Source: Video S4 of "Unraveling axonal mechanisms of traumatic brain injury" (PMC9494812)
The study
The authors grow human neurons, differentiated from H9-derived neural stem cells (about 40 days of maturation), in microfluidic chambers where only axons cross a flow channel. A syringe pump pulls medium through the channel, perpendicular to the axons, as a mechanical injury, and the immediate response of the axons is studied.

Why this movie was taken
It illustrates live tracking of axon shape. The neurons carry membrane-targeted mCherry (mem-mCherry), which marks the axon membrane; grayscale is inverted, so signal is dark. Software divides the axon into segments and measures their width: blue outlines mark normal shaft, red outlines mark segments classed as swelling (at least 1.5 times the median width in that frame). The first frame shows no outlines. Single panel, 1 frame per second, printed clock 0 to 418 s, scale bar 10 µm. The text describes 30 s pre-injury (10 µL/min), 90 s injury (100 µL/min) and 150 s post-injury (10 µL/min); this file is longer, so exact stage times here are unsure.

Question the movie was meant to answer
Does the shape or width of an axon change before, during and after the flow, and if so where, when and for how long?

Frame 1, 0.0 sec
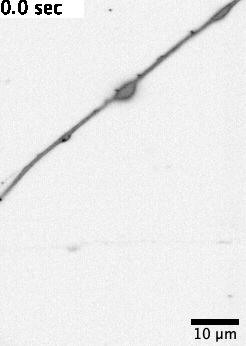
The system is a single axon of a human neuron, grown through a flow channel while its cell body lies outside the field. Its plasma membrane, marked by mem-mCherry, encloses a cytoskeleton known from other work: long microtubules that serve as tracks for motor-driven cargo, neurofilaments that fill the shaft, and a submembrane lattice of actin rings and spectrin. The lattice and membrane tension hold the axon as a slender cylinder, and local widenings form where cargo or organelles collect or where that scaffold yields. Flow across the axon will drag it sideways and stretch it between its attachments. The experiment asks whether this load makes the shaft swell, where, and whether it recovers.

At clock 0, presumably before the strong flow, the axon is continuous and almost straight, so it is probably under some tension. Yet it is not uniform: a shaft under about 1 µm wide opens into a varicosity roughly 3 µm across, with mem-mCherry tracing its rim, and a slimmer spindle-shaped widening lies further along. These swellings therefore predate the injury; whether they hold stalled organelles cannot be told from a membrane marker. Small dark knobs along the shaft may be membrane folds, short protrusions or vesicles. A much fainter neurite nearby probably expresses little marker.

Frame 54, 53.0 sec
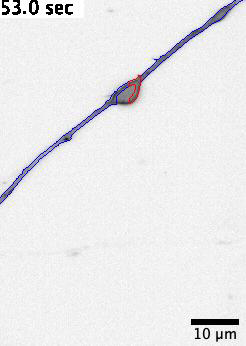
The axon essentially holds its shape through this interval. The shaft stays continuous, slender and nearly straight, with no new swelling or beading, so its cytoskeleton and attachments are balancing whatever load is present. The existing varicosity persists, becoming slightly more teardrop-shaped, with its belly fuller on one side of the shaft. Fluid, membrane or cargo may be shifting inside it, but a small tilt or focus change would look similar.

The swelling label appears on one end of the varicosity, disappears while the bulge remains, then returns at the other end, leaving part of the bulge unoutlined; this reflects segmentation, not rapid swelling and recovery. The spindle-shaped widening also persists, though unflagged.

The faint neighbouring neurite holds still until about 43 s, then drifts by 1 to 1.3 µm, mainly along one stretch, while the main axon barely moves. Gentle drag on a slacker neurite could explain this, but it does not establish that the injury flow has begun.

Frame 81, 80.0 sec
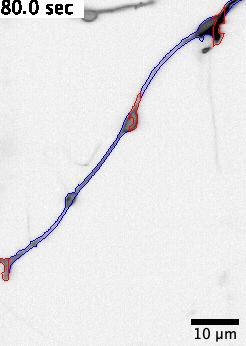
The axon is now being dragged sideways and yields like a tethered cable, so the strong flow has probably begun. Until about 66 s the shaft barely moves, while the varicosity's belly broadens downstream and the faint neurite bows further the same way, supporting drag as the cause of its earlier drift. Then the belly gives way. It is drawn into a blunt finger about 7 µm long by 70 s, only a thin tether about 11 µm long remains at 71 s, and by 72 s that is gone too. The varicosity keeps less than half its former area, so the lobe was probably shed downstream, although no free fragment is caught.

Meanwhile the axon deflects by roughly 6 µm at the varicosity and 13 µm farther along, taking on an S-shaped bend that implies uneven anchorage. The small knob slides 4–5 µm along the shaft away from the varicosity and widens from about 1.9 to 2.4 µm, carrying its dark spot. Faint upstream threads may be adhesions peeling off.

The shaft remains continuous; its gaps at 71 s were blur. From 72 s very dark material, probably clinging membrane, spreads over the spindle, so its swelling label is unreliable. A second axon with a rounded varicosity is swept into view from about 76 s.

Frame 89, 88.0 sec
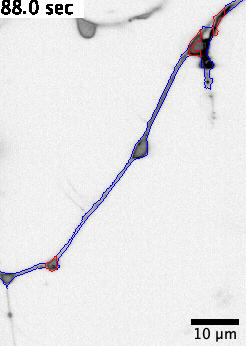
The axon yields further to the flow and goes from a gentle S to taut, nearly straight spans with a sharp corner. The varicosity travels about 6 µm downstream at roughly constant size, so its flickering swelling label does not report growth. Its distances to the spindle and to the widening at the field edge change little, suggesting that slack and slipping attachments, more than stretch, supply this movement.

The abrupt step comes between 82 and 83 s: the knob leaves a point where a thread held it from upstream and reappears about 9 µm farther along the shaft, now at the corner. It had already been sliding that way, and a dark spot is again visible inside it, so it is probably the same bulge released from an anchor, not a new one. It also keeps growing, from about 2.4 to 2.8 µm wide, while the varicosity does not, so it is probably gathering membrane or contents from the shaft it sweeps over. The faint gap beside it at 83–84 s closes by 85 s, so the shaft was probably out of focus, not cut.

Dark material keeps gathering on the spindle even as a beaded tail is drawn off it downstream; the spindle's own outline beneath becomes rounder and broader, although the overlap hides part of it. The widening at the field edge also trails a beaded thread, perhaps a membrane tether.

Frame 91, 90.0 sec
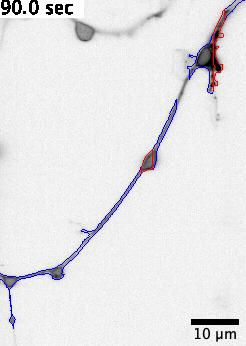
The axon keeps yielding as an almost inextensible cable. In two seconds the spindle and varicosity each travel about 3 µm downstream, the corner knob about 2 µm and the field-edge widening about 1 µm, yet the distances between them barely change. This supports the earlier idea that slack is fed in as attachments slip, probably mostly from beyond the spindle, rather than the shaft being stretched. The lower span changes from nearly straight to bowed downstream, and the corner opens, so load is spreading along it.

Faint threads now trail upstream of the spindle, and the thread on the lower span swings and appears shorter; both are probably adhesions or membrane tethers under tension, the latter perhaps peeling.

The varicosity stays about the same size despite regaining its swelling label, while the spindle looks rounder but loses its own, perhaps by rotating. The unoutlined stretch of shaft at 90 s remains visible, blurred rather than broken. The field-edge tether keeps its bead at a constant distance, so its new outline is not growth.

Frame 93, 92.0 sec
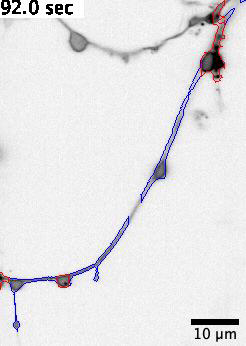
The upstream attachments are giving way, letting the axon sag further downstream. At 90 s threads still pull upstream from the spindle and lower span. By 91 s the spindle's threads are gone and a puff of membrane fragments lies downstream of the shaft, which then straightens. By 92 s the lower-span thread points downstream and the shaft there has dropped about 7 µm, faster in the second second, forming a kink. This supports the adhesion idea. The thread's base also sits about 3 µm nearer the knob, so it probably slid along the membrane, unless this is a new tether.

Distances between spindle, varicosity, knob and field-edge widening still barely change. The widening moves about 1.5 µm inward and another follows it into view, so slack is now also fed from that end.

A second axon, itself bearing varicosities, bows downstream and meets or overlaps the main axon above the spindle, making swelling labels there unreliable. The varicosity and knob swap labels without clear growth, and the blurred shaft remains continuous.

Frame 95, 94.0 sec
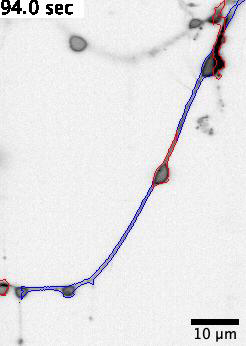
The lower span keeps settling downstream but is slowing: the kink moves about 3 µm over the interval, against about 7 µm before, so the released slack is probably nearly taken up. Spindle and varicosity drop only about 1 µm, and path lengths between spindle, varicosity, knob and field-edge widening hardly change, so the shaft still behaves as nearly inextensible. Slack still enters at the field-edge end, bringing the next widening further into view.

The membrane is more compliant. The field-edge tether lengthens from about 8 to 10 µm, probably by membrane being pulled out under drag. The kink's thread slides about 2 µm nearer the knob, supporting a mobile attachment; by 94 s a dot lies about 8 µm downstream of its stub, either a thinned tether's tip or a vesicle pinching off. The membrane puff drifts only about 2 µm, so it is probably still tethered.

The varicosity regains its swelling label together with plainly thin shaft, so this is no proof of growth. The second axon's shaft blurs, probably by leaving focus.

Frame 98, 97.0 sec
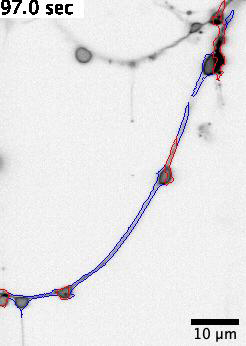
The lower span loses its point load and relaxes into a smooth arc, as expected when drag is spread along a flexible cable. Between 94 and 95 s the kink vanishes, the shaft there springs back upstream by about 2 µm, and a small point appears on the knob's near side. The thread probably slid into the knob, though it could have detached instead. The knob gains a swelling label without clear enlargement.

Load persists toward the field edge: the tethered widening drops about 2 µm and is drawn into a cone, while its tether lengthens beyond view, supporting membrane extraction under drag.

The varicosity seems to tilt, then compacts, so its label again follows orientation. The gap above it at 97 s is probably blur: neither side recoils, as a severed, loaded axon should.

The second axon shifts about 2.5 µm downstream between 96 and 97 s and returns to focus intact, with a roughly 12 µm tether whose tip was already visible.

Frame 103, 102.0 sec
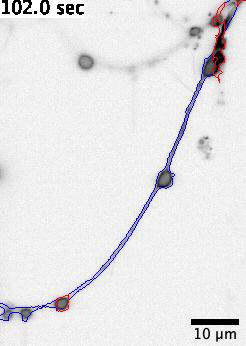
The flow now moves mainly the span toward the field edge, while the upper axon has nearly reached force balance. The knob and field-edge widening drop about 2–3 µm, the varicosity less than 1 µm and the spindle hardly at all, so the upper part is probably firmly held and the remaining slack is taken up below.

The knob also approaches the widening, from about 9 to 8 µm, and moves away from the varicosity by a similar amount, leaving the total path almost unchanged. This gradual shift supports a bulge sliding along the shaft, though tilt could contribute. It is also swelling: it rounds up, with mem-mCherry tracing a rim, and widens from about 2.9 to 3.2 µm, which favours a swelling of the axon over material clinging outside.

The gap above the varicosity closes by 100 s, confirming blur. A new one beside the knob at 100–101 s closes by 102 s, so the axon is uncut. The field-edge tether and second axon fade together with this focus change, so neither need have detached.

The varicosity becomes rounder at similar size yet loses its swelling label, whereas the thin tether is briefly labelled swollen; neither shows a real width change.

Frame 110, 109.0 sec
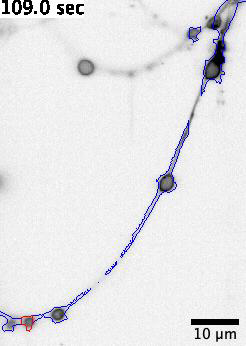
The lower axon keeps creeping downstream at a steady few tenths of a micrometre per second, without the earlier abrupt slips, so it is probably close to balancing the drag. The knob drops about 2.5 µm, the field-edge widening just under 2 µm, and the varicosity and spindle less than 1 µm. The knob also closes on the widening, from about 8 to 6.5 µm, while the varicosity–spindle distance holds, further supporting material sliding along an inextensible shaft.

The puff of membrane fragments vanishes by 103 s and does not return, so my tethering guess looks doubtful, or that link failed.

The field-edge tether reappears at 104–106 s, confirming it had not detached. The second axon's tether now measures about 15 µm, probably lengthened by drag.

The shaft beside the spindle fades and returns by 108–109 s; the new gap above the knob is probably also focal, since neither side recoils. Swelling labels flicker without clear growth.

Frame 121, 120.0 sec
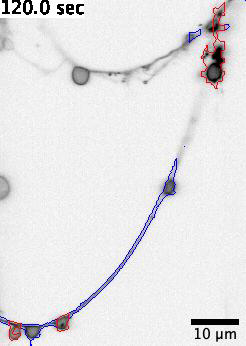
The main axon is settling into force balance with the flow. The knob falls about 0.8 µm in the first two seconds, then slows to under 0.1 µm/s. The knob and both field-edge widenings also shift about 1 µm inward together, so slack still enters from that end. Their spacing holds near 6.5 µm, so the knob's apparent sliding has stopped.

The widenings, and to a lesser extent the knob, now hang from the downstream side of a slender shaft, as if drag displaces a compliant bulge more than the stiffer core. None clearly enlarges, despite swelling labels. The varicosity narrows and refills with focus; the gap above the knob closes by 111 s, confirming blur.

On the second axon, the long tether disappears between 111 and 113 s, as its round varicosity shifts about 1 µm along the axon. It stays absent when the earlier focus returns, so it probably detached or retracted. A fine bead-tipped strand then splays from the shaft, perhaps a peeling branch or new tether.

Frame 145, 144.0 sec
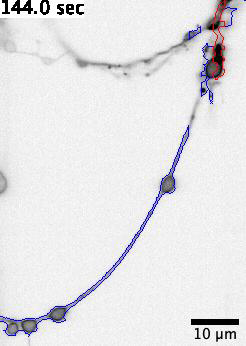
The axons now stop yielding and begin to recoil upstream. The knob rises about 2 µm, mostly after 128 s, the field-edge widening just over 1 µm and the spindle only about 0.5 µm. The second axon and the faint neurite rise too. Distances along the main axon hardly change while knob and widenings shift outward, so slack is now withdrawn toward the field-edge end. Weaker drag could explain this shared recoil, as could active axonal tension; streaming tethers at 136–144 s show that some flow probably persists.

The second axon's varicosity fails locally. It stretches downstream into a teardrop by 128 s and hangs as a full pear on a narrow neck at 130 s; one second later the body is gone and only a tether about 9 µm long remains, shrinking to 5–6 µm by 132 s and gone by 140 s, leaving a small bulge. Because the body was still full when its neck had narrowed, it was probably shed downstream and the tether then drawn back; draining into the shaft within a second is less likely. This repeats the loss of the main varicosity's lobe. The shaft remains.

The main axon's bulges persist, the knob more centred on its shaft, yet all lose swelling labels, so this is not recovery.

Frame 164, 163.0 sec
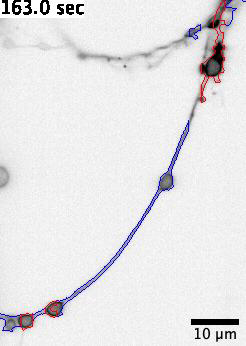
The axons continue to recoil upstream, but gently: the main axon's knob and field-edge widening rise just over 1 µm in 19 s, the varicosity and spindle about 0.6 µm. The second axon rises about 1.5 µm and the slack faint neurite nearly 3 µm, too unequal for image drift alone. Spacings along the main axon hold while knob and widenings shift outward, so slack is still being withdrawn toward the field edge. No sudden rebound marks flow stopping; declining drag or axonal tension both remain possible.

Above the spindle, small dark dots vanish and a lobe appears beside it by 160 s; clinging membrane may have slid along, though focus could reveal a different part. A bead below it moves about 1.6 µm down the shaft between 147 and 150 s, perhaps cargo or sliding membrane.

The main shaft fades at 154–157 s as the second axon sharpens, then returns intact, so this is focus. Knob and widening regain swelling labels without growth.

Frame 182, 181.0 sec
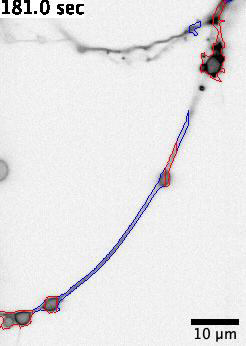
The axons keep recoiling slowly upstream, with no sudden rebound to mark the flow stopping. In 18 s the main axon's knob rises about 1 µm, the varicosity 0.7 µm, and the field-edge widening and spindle about 0.5 µm, while the second axon and faint neurite rise about 1.5 µm. Knob and widening again shift outward at constant spacing, so slack is still being withdrawn at that end without obvious stretching. A thread streaming downstream near the spindle at 166 s, gone by 172 s, and the widening's persistent tether suggest some flow remains.

The bead below the spindle reverses its earlier course, moving about 2 µm back toward it: quickly at first, then slowly, with another step by 181 s. Motor-driven cargo can reverse, but the bead is sharp while the shaft beside it blurs, which favours mobile membrane clinging outside.

The varicosity's label extends onto thin, defocused shaft, and the bulges downstream show no clear growth or recovery.

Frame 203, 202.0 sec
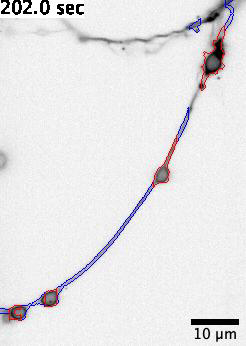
The axons keep recoiling upstream slowly and without a jump, so drag is probably still declining or axonal tension is taking up slack. In 21 s the main axon's knob and field-edge widening rise just over 1 µm, the varicosity and spindle slightly less, and the second axon about 2 µm.

What changes is the pull at the field-edge end. The widening shifts about 1 µm outward while the knob barely follows, so their long-constant spacing grows from about 6.5 to 7.4 µm and the neck between them looks thinner. Local stretch could explain this, as could the widening sliding along the shaft, since the path from knob to varicosity hardly changes. The widening's tether is last clear near 184 s; it may have retracted, detached or left focus.

The shaft above the varicosity sharpens intact, confirming blur. The bead holds its distance from the spindle, whose side lobes diminish, perhaps as clinging membrane shifts. The bulges persist at similar size despite flickering swelling labels, so neither new swelling nor recovery is evident.

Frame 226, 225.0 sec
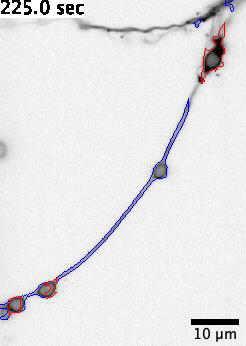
The main axon keeps recoiling at a nearly steady pace, still without a rebound. In 23 s the knob and field-edge widening rise about 1.7 µm, the varicosity 0.9 µm and the spindle 0.5 µm, while the second axon flattens upstream by about 2.5 µm. The long, sagging spans recover most and the firmly held spindle least, as expected if drag is weakening or axonal tension is slowly winning.

The knob moves about 0.7 µm outward, more than the widening, so their spacing stops growing and settles near 7.1 µm. This favours small slips or reorientation of the bulges over progressive stretching of the neck. The bead below the spindle creeps under 1 µm toward it, close to measurement error.

The shaft beside the varicosity fades at 214 s and returns intact, so this is focus. Varicosity and knob both lose their swelling labels then, although their bulges persist, and the varicosity's label later returns and vanishes again. Nothing here shows new swelling or recovery.

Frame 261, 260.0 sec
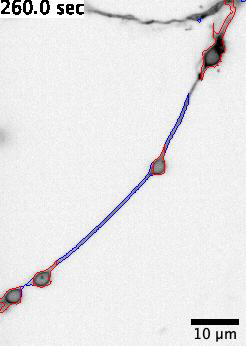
The main axon keeps recoiling and is becoming taut rather than slack: its lower span straightens, with the sag between varicosity and knob falling from about 1.5 µm to roughly half a micrometre. In 35 s the knob rises about 2 µm and the field-edge widening slightly less, at a nearly steady pace, while the varicosity and spindle rise only about 0.8 µm. The knob and widening also shift outward, so slack is still leaving through that end. The knob–varicosity path changes by only about 2%, close to measurement error. The second axon rises up to about 3 µm. Weakening drag or axonal tension could still explain this shared, gradual return.

Knob–widening spacing stays near 7 µm, further weakening progressive stretch of the neck. As tension realigns the shaft, the knob sits more in line with it, with no clear loss of volume.

The varicosity stays labelled from 242 s without visibly widening, and the labels again include thin shaft. Shape is therefore recovering along the axon's path, but not in its bulges.

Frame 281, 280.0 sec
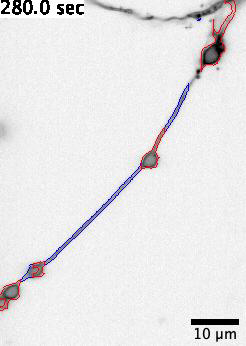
The main axon keeps recoiling, and the movement now shifts to the varicosity, which travels about 2.4 µm upstream and outward in 20 s, after only about 0.8 µm in the previous 35 s. The lower span has lost its last visible sag, so tension toward the field edge is probably now transmitted to the varicosity instead of just taking up slack. The spindle hardly moves and stays about 25.5 µm from the varicosity: the upper span swings around this anchor and the bend at the varicosity opens by about 5°.

The knob moves about 2 µm and the field-edge widening about 1.2 µm, at a constant spacing near 7 µm, so the axon still shows no clear stretch. Weaker drag could contribute, since the second axon also rises about 1 µm.

As the shaft realigns, the varicosity becomes more teardrop-shaped and the knob more spindle-like, without clear swelling or recovery. The varicosity's label disappears at 273 s and returns although its bulge persists. The bead below the spindle appears double by 280 s, through separation or focus.

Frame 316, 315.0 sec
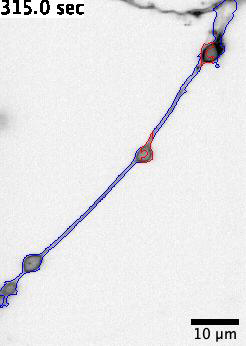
The main axon keeps creeping back upstream, but more slowly, as if nearing a balance between declining drag and its own tension. The varicosity moves about 1.7 µm in 35 s, against 2.4 µm in the previous 20 s; the field-edge widening and spindle move well under 1 µm. The varicosity–spindle distance stays near 25 µm, so the upper span still pivots around its firm anchor, opening the bend by roughly 3°. The lower span shows a slight bow again, so the pull along it may have eased.

The knob changes most: between 286 and 292 s it goes from small and irregular to rounded, nearly 4 µm across, while shifting about 1 µm outward, and it stays so. Rotation or focus is likelier than swelling, because its edge sharpens as it appears to enlarge. Its earlier spindle-like look was therefore probably not realignment. Labels come and go while its bulge persists, and at 315 s it is unflagged. The shaft near the bead is now outlined and intact.

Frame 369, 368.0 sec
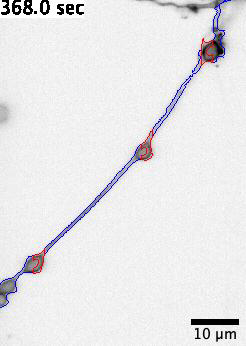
The axons have now nearly reached mechanical balance. Over 53 s the varicosity rises only about 0.6 µm, against 1.7 µm in the previous 35 s, and the spindle and field-edge widening drift less than about 0.5 µm. The knob moves about 0.4 µm inward, so the long withdrawal of slack has probably ended. Distances along the main axon hold within about 1%, while the second axon still rises about 1 µm.

The knob alternates with focus between a rounded outline containing a dark spot and a smaller, angular one, supporting focus or tilt over swelling. The spot may be a vesicle or membrane fold. The shaft beside it fades at 350 s and is intact by 359 s, so it is not cut.

Below the spindle, a bead appears about 4 µm farther along the shaft by 324 s, then stays put; it may have slid, or be a different bead.

The bulges persist despite flickering labels, so position has stabilised without clear recovery of width.

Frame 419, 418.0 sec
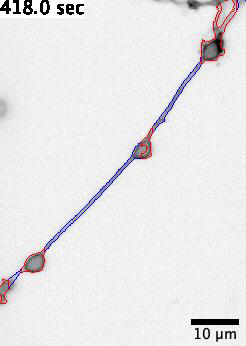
The axon has essentially reached mechanical balance, and the recoil has nearly run out. Over 50 s the varicosity drifts only about 0.5 µm, the knob and spindle less, with their spacings unchanged, while the second axon rises about 0.6 µm. The varicosity remains about 13 µm from where it began and has regained only part of the distance it was dragged, as expected if some attachments slipped for good.

The upper shaft fades at 376–385 s and a gap opens above the knob at 401 s; both close without recoil, so they reflect focus, not breaks. The sharper focus also shows a small bump about 7 µm from the varicosity, probably present earlier. The spindle's dark mass sits about 1.5 µm farther from the varicosity by 401 s, perhaps clinging membrane sliding. Beyond the spindle, the new swelling label encloses two faint strands and the empty space between them, so it is not a wider shaft.

The varicosity and knob persist at similar size despite changing labels. Against the start, though, the bulges have changed: the knob is about 4 µm wide, twice its original width, the spindle is a rounded swelling, and the varicosity never regrew the lobe it lost. The lasting response is therefore displacement together with new swelling that shows no recovery.

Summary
The flow drags the axon into a bow and makes its bulges migrate, grow or shed membrane while its shaft stays intact. From 0 to about 66 s it is nearly straight, with a varicosity, a slim spindle-shaped widening and a small knob. Then drag rises: the varicosity's belly is drawn into a finger and lost by 71–72 s, leaving less than half its area. The axon bows downstream in steps (66–94 s) as threads, probably adhesions, give way and slack feeds in. The varicosity–spindle distance stays near 25–26 µm, arguing against lasting stretch there.

By 120 s the axon is near force balance, with the varicosity 22 µm from its start. After about 128 s it recoils slowly, without a rebound, as drag declines or axonal tension acts. The lower span straightens by 280 s; the path from varicosity to knob shortens from about 36 to 32.5 µm, through contraction or bulges slipping back. Movement nearly stops by 368–418 s, with the varicosity 13 µm displaced. Apparent gaps were loss of focus.

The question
Yes: both path and width change. Before the strong flow the widths are nearly steady, apart from the varicosity's belly broadening. As the axon bows, the knob widens from about 1.9 µm to 2.8 µm at 88 s and 3.3 µm at 109–120 s, and stays at 3.4–4 µm to the end. Its mem-mCherry signal rises several-fold while the varicosity's stays level after its early loss, so neither rotation nor focus explains the growth. The spindle rounds from about 1.8 µm to roughly 3 µm by 90 s and 4 µm at the end, though dark clinging material obscures it. The shaft looks perhaps 15% thinner, near the resolution limit. No width recovers within about five minutes; in rodent neurons struck by fluid puffs, varicosities form within 5 s and need 20 min or more to recover halfway [PMC8785443]. Swelling labels flicker on unchanged bulges and are a poor guide. Flow times are inferred.

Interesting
1. Bulges shed material. The main varicosity loses its lobe at 70–72 s, and the second axon loses its roughly 3 µm varicosity between 130 and 131 s, when a full pear on a narrow neck becomes a tether. I am confident of both losses and fairly confident of shedding over draining. Cytosolic dye and vesicle collection downstream would test this.

2. The knob slides from about 16 to 36 µm from the varicosity between 68 and 115 s, jumping about 9 µm at 82–83 s as it leaves a thread, and grows as it goes. Its persistent dark spot says it is probably one bulge. It may sweep up membrane and cytoplasm from the shaft, or swell by local influx. Membrane, cytosolic and microtubule labels together would separate these.

3. Recoil lasts minutes and is incomplete, suggesting slipped anchors plus either slow axonal contraction or declining drag. Slippage is likely; contraction is uncertain. Tracer beads would report flow, adhesion imaging would reveal slippage, and blebbistatin would test myosin's role.

